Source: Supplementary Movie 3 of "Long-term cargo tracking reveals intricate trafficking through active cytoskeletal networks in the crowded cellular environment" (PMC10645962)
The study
The authors use interferometric scattering (iSCAT) microscopy, which detects light scattered by unlabelled objects, combined with fluorescence, to follow intracellular cargos in living COS-7 cells (monkey kidney fibroblast line).

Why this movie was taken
To follow a cargo of known identity, a GFP-labelled late endosome, by fluorescence and iSCAT together. No drug treatment is mentioned. Three panels, which appear to show the same area; they are unlabelled, and their identity is inferred from the text and their appearance. Left: GFP fluorescence, with a green dot and line for the tracked position and path. Middle: static-background-removed (SBR) iSCAT, showing all scattering structures. Right: time-differential (TD) iSCAT, one time-averaged image divided by another 0.2 s apart, so displaced objects appear as dark-bright pairs and static ones cancel. The yellow circle at right presumably marks the tracked cargo. The printed clock runs from 0.0 to 56.8 s, about 0.2 s per distinct frame. Scale bar length not given.

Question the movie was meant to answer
How does one labelled late endosome move over about a minute, and how far can it be followed in each channel?

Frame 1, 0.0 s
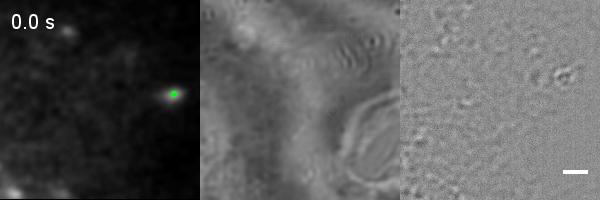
A COS-7 fibroblast carries its late endosomes through a cytoplasm crowded with other organelles. Late endosomes collect internalised material and pass it on to lysosomes. In other work, kinesins pull them along microtubules toward the periphery and dynein pulls them back toward the cell centre, and contacts with other organelles, such as tethering to the ER, slow them down [PMC8316374]. With no drug mentioned, this movie should probe that ordinary transport: GFP gives the cargo its identity, while scattering shows the cargo together with its unlabelled surroundings.

At the start, one compact GFP-positive endosome stands well apart from the few others, a faint one and a brighter group at the edges of the area, so its identity should be easy to keep. It has no path yet. In SBR scattering it does not stand out among stronger structures, including a large rimmed body nearby. That body is only about six to eight GFP-spot widths tall where it is visible, so a vacuole or membrane fold is likelier than the nucleus. The strongest TD signal lies just beside the GFP spot. If the panels are slightly misaligned, it may be the endosome itself, already shifting within 0.2 s; another cargo there cannot be excluded from one moment.

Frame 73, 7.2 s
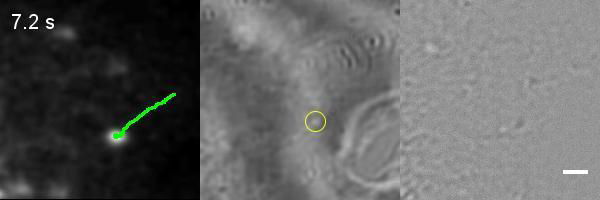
The endosome makes one directed run and then stops, as ordinary microtubule transport predicts. It starts slowly, speeds up along a nearly straight, gently bending path to its fastest between 2 and 3 s, slows by about 3.6 s, then shifts only slightly until 7.2 s. Free diffusion would not give such a long, persistent course, so a motor is probably pulling it along a microtubule. Neither motor nor track is visible, and without a clear cell centre I cannot choose between dynein and kinesin. The stop may reflect motor detachment, opposing motors or an obstacle.

The paused endosome's GFP looks brighter and slightly more compact, perhaps from less motion blur or better focus. GFP follows it throughout, while the two scattering readouts take turns. TD marks it almost unbroken from 0.4 to 4.1 s, because it is moving, then only now and then. SBR misses it through the fastest stretch, from about 1.9 to 3.4 s, but holds it well once it has stopped. At 7.2 s it is circled in SBR but not in TD, as expected for a nearly still cargo. The scattering marks lie offset from the GFP spot but travel with it, so they probably report the same cargo.

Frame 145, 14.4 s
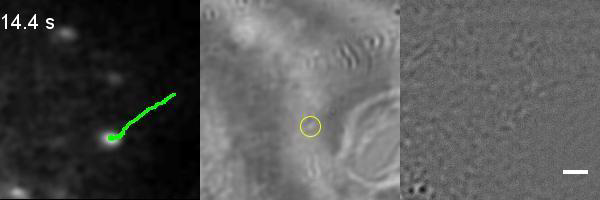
The endosome stays essentially parked, interrupted by a small onward step rather than a new run. It barely moves until about 9.6 s, shifts a short way by 12.0 s, then nearly stops again. The 7 s displacement is only about a tenth of the earlier run's length, and it continues away from the starting point without retracing the path.

Most likely the endosome is still held to a track or neighbouring structure and advances through a brief motor pull or slippage of a tether. A local push remains possible, because the faint GFP-positive endosome nearby makes a step almost twice as large, in a similar direction, just before, mostly between 10.2 and 10.8 s. The two could be responding to one local movement of the cytoplasm or a shared structure. The GFP-positive endosome farther off and the large rimmed body barely move, which argues against whole-cell drift.

The SBR-circled particle makes the same small step as the GFP spot and is held at every moment, strengthening the case that they are one cargo. TD marks the endosome only at some moments, fewer than half, and not at all for most of the time after the step, as expected when most displacements over 0.2 s are tiny. A strong TD pair at 13.2 s lies where the faint endosome should appear, so it probably reports that cargo jiggling while this one waits.

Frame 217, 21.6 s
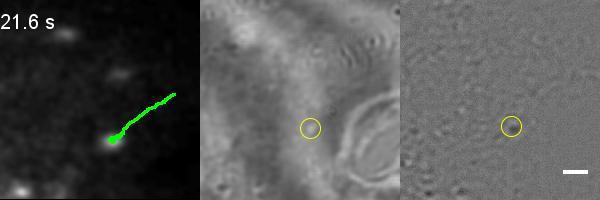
The endosome stays paused, now for most of the time since its run ended near 3.6 s. Its net displacement over these 7 s is only a few hundredths of the run length, and its path thickens into a knot rather than extending. Its one candidate step falls between 18.0 and 19.2 s, when the GFP spot and the SBR-circled particle shift together by a tiny amount and stay there. This step is oblique to the earlier run, so it looks more like a small swing on a tether, a flexing track or a nudge from a neighbour than renewed motor travel.

The shared shift further supports one cargo in both channels. SBR holds it throughout, whereas TD marks it only about a third of the time, in short bursts. One burst falls at 18.0 to 18.3 s, as the step begins, and another from 20.8 s to the end of the interval, so it is restless again although its GFP has barely moved. In other work, motors stay engaged and make cargo jiggle during pauses [PMC12937800], which could give such bursts, but so could any push.

The surrounding cytoplasm remains active: between about 18.4 and 20.8 s the faint GFP endosome moves by roughly a seventh of the run length, with strong TD contrast at its place, and the GFP group at the edge also shifts slightly. The pause is therefore probably local to this endosome.

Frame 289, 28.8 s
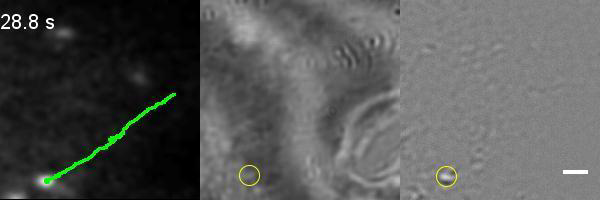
The endosome restarts and makes a second directed run, about as long as the first. It moves fastest from 21.6 to 24.0 s, slows by 25.2 s, barely moves until 27.6 s, then advances again by 28.8 s. It continues along nearly the same line without reversing, so it probably stayed near its track during the long wait and re-engaged the same type of motor on the same microtubule or an aligned one. Whether an obstacle cleared or motors rebound cannot be seen.

The two scattering readouts complement each other: TD marks the endosome while it travels and loses it at 26.4 and 27.6 s, when it is nearly still, whereas SBR loses it at 24.0 s, mid-run over changing background, but holds it through the pause.

The faint GFP endosome moves roughly the opposite way, mostly between 24.0 and 26.4 s, and a strong TD pair at 25.2 s is probably that cargo. Opposed movements argue against drift and fit bidirectional transport.

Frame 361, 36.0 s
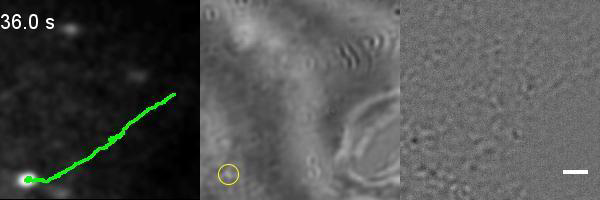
The endosome turns, parks again and is joined there by a second GFP-positive endosome. It leaves its earlier line by roughly a third of a right angle and covers about a quarter of the second run's length in two similar advances, one by 30.0 s and a slower one by about 32.4 s. A bend followed by a stop would fit a cargo switching to a crossing microtubule, or following a kinked one, and then stalling there. Neither track is visible, so release and tethering to a neighbouring structure remains possible. It has still made no sustained reversal.

The neighbour belongs to the group at the edge of the area. It comes up to the parked endosome between about 32 and 33 s, and TD shows it as a separate dark-bright pair closing the gap. The two GFP spots then merge into one larger spot about 45% brighter than the endosome alone, so the brightening is mainly this overlap rather than better focus. In other work, late endocytic organelles tether and meet by kiss-and-run or full fusion [PMC8186482]; here they lie too close to resolve, so contact is probable and fusion unknown.

SBR holds the particle almost throughout, but its contrast turns dark from about 31.4 to 34 s, spanning the arrival. Scattering contrast depends on height above the glass [PMC10081331], so the endosome may have shifted up or down. TD activity at the site from 32.8 to 34.3 s probably mixes the newcomer with the endosome's own adjustment, and it then mostly ceases.

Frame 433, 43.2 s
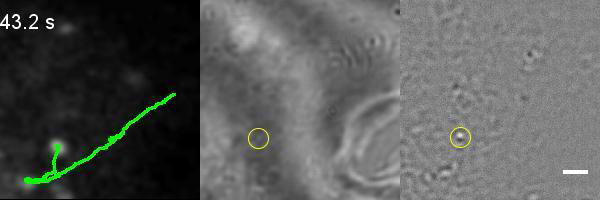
The endosome makes its first sustained reversal: it leaves its parking place, backtracks past its recent bend and turns onto a new course. It stays parked until about 40 s, is clearly on its way back by 40.8 s and is off its old line by 42.0 s, then travels steeply away from it to 43.2 s. Probably the opposing class of motor takes over, kinesin or dynein, and the endosome then switches to a crossing microtubule near the bend. One motor switching between oppositely oriented tracks is also possible. In reconstituted transport, chance attachment and detachment of opposing motors is enough for such reversals [PMC10662051].

TD picks it up from 39.4 s, slightly before its GFP visibly leaves, and then marks it almost unbroken; the only lapse is about 0.2 s near 42.0 s, at the turn onto the steep course. SBR contrast is weak there and lapses just after, for under half a second. Both gaps are too short to mean a stop.

The second GFP-positive endosome stays behind at the parking site. The GFP left there, about two fifths of the joint signal, is close to what that neighbour added on arrival, and a small ringed structure remains there in SBR. The two therefore probably met and parted. The departing endosome is about as bright as in its first pause, so there is no sign of large loss, although a small exchange of material cannot be excluded.

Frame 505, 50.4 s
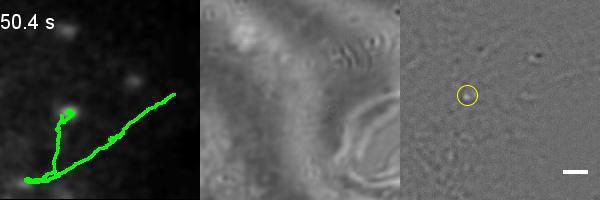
The endosome completes its steep run in steps, then hesitates and hops sideways. It travels quickly until 44.4 s, nearly stops by 45.6 s, makes a shorter advance by 46.8 s, and slips slightly back and sideways until about 48.6 s. It then hops obliquely by 50.0 s, roughly toward the side where it began, and slows again. This stop-and-turn resembles a cargo meeting a filament crossing, where motors on both tracks pull until one wins, but a loosely tethered endosome pushed by its surroundings could also look like this. Its GFP spot tilts and lengthens along the hop at 49.2 s, probably motion blur, although brief deformation by pulling is possible.

In SBR the endosome turns from bright to dark between 46.2 and 47.1 s and stays dark until about 49.2 s, during the hesitation. Since scattering contrast depends on height above the glass [PMC10081331], it may have been lifted or lowered as it worked past an obstacle or crossing filament; the uneven background could contribute.

TD loses the endosome for about 1 s during the 45.6 s stall and for about half a second near 48.8 s, but otherwise marks it through the hesitation, so small wobbles continue there. SBR instead loses it around 44.4 and 50.4 s, probably against uneven background. The GFP left at the parking site persists, as expected for a separate endosome.

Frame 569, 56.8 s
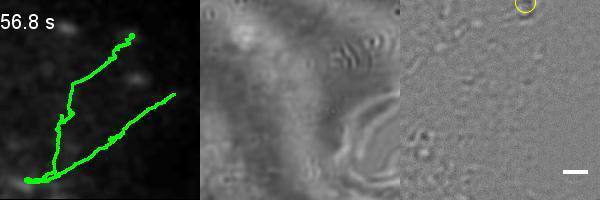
The endosome breaks free of its hesitation and makes its most sustained return toward the side where it began. It first resumes its steep run until just after 51.5 s, so the oblique movement before was only a short hop. It then turns by about half a right angle and travels as fast as at any time in the movie, easing by 53.6 s. It slows by 54.7 s, nearly stalls, and advances again by 56.8 s. The sharp turn without a pause suggests a quick switch to a crossing microtubule. The new course is nearly antiparallel to the opening run, within about 5 degrees, which strengthens the case for the opposite motor class, if neighbouring tracks share polarity.

TD shows strong pairs at 51.5 and 52.5 s and marks the endosome nearly all the time, apart from about half a second near 56 s. The gap between GFP and scattering positions widens, but a single fixed stretch of one panel onto the other accounts for it along the whole path, to within a small fraction of the GFP spot's width, so both channels follow one cargo. GFP dims and broadens by more than half while the other endosomes keep their brightness, which points to defocus or a rise away from the glass rather than bleaching. It still follows the endosome as its scattering signal reaches the field edge.

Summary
A late endosome in a COS-7 cell alternates directed runs, pauses and turns, as expected if motors pull it along microtubules and intermittently stall or detach. Neither motors nor tracks are visible, so that mechanism is inferred; in the study's own companion maps, straight cargo tracks give way to patches in what appears to be the nocodazole-treated movie, which fits. The endosome runs on a nearly straight path until about 3.6 s, then waits about 18 s with only small displacements. It restarts near 21.6 s on almost the same line, hesitates between about 25 and 27.6 s, then continues. It bends, slows and parks by about 32.4 s, where a second GFP-positive endosome joins it within about a second. At about 40 s it reverses, leaves that neighbour behind, backtracks past the bend and takes a steep new course. It hesitates from about 45 to 50 s, turns sharply just after 51.5 s and travels fast until 53.6 s, nearly antiparallel to its opening run, with a further advance by 56.8 s. It ends only about one run-length from its start after a path five to six times longer. Other cargos mostly move independently, which argues against whole-cell drift.

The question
The movie answers both parts. The endosome moves by runs, pauses, one sustained reversal and sharp turns; the paths at 14.4, 28.8, 43.2 and 56.8 s show this. GFP follows it throughout, though dimly at the end. SBR scattering marks it about 85% of the time, best during pauses (14.4 s), and loses it for spells of up to about 2 s, often in fast runs over uneven background (1.9 to 3.4 s, 24.0 s, 44.4 s) and finally near the field edge (56.8 s). TD marks it about 63% of the time: about 95% while it moves faster than roughly a quarter of its top speed, but only half of the time when slower. At least one scattering readout marks it about 98% of the time, so the two complement each other. Without a scale length, absolute distance and speed are unknown; one cargo gives no general detection rate.

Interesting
First, the endosome resumes its original direction after 18 s. It may have stayed tethered to its track with the same motor class dominant; other work finds motors still engaged during pauses [PMC12937800]. I am confident of the retained direction, but not of its cause. Labelled microtubules, with acute dynein or kinesin inhibition, would test this.

Second, it turns sharply just after 51.5 s with almost no pause, but hesitates from about 45 to 50 s, when its SBR contrast also reverses, a possible change in height. Filament crossings could explain both, with different outcomes of motor competition; a kinked track or a push from neighbours could too. I am fairly sure of the turns and unsure of crossings. Imaging microtubules and ER together would help.

Third, another endosome joins the parked one at about 32 to 33 s and remains when it leaves near 40.5 s, so the GFP left there is best explained by that neighbour. I am fairly confident of the meeting, seen in GFP and TD alike. Late endocytic organelles are known to meet by kiss-and-run or fusion [PMC8186482], but whether these two touched or exchanged material, and whether the meeting delayed departure, is open. Two-colour imaging with photoactivated cargo would test exchange.

The widening GFP–scattering offset follows one fixed stretch between the panels, so it reflects panel scaling and not separate cargos.

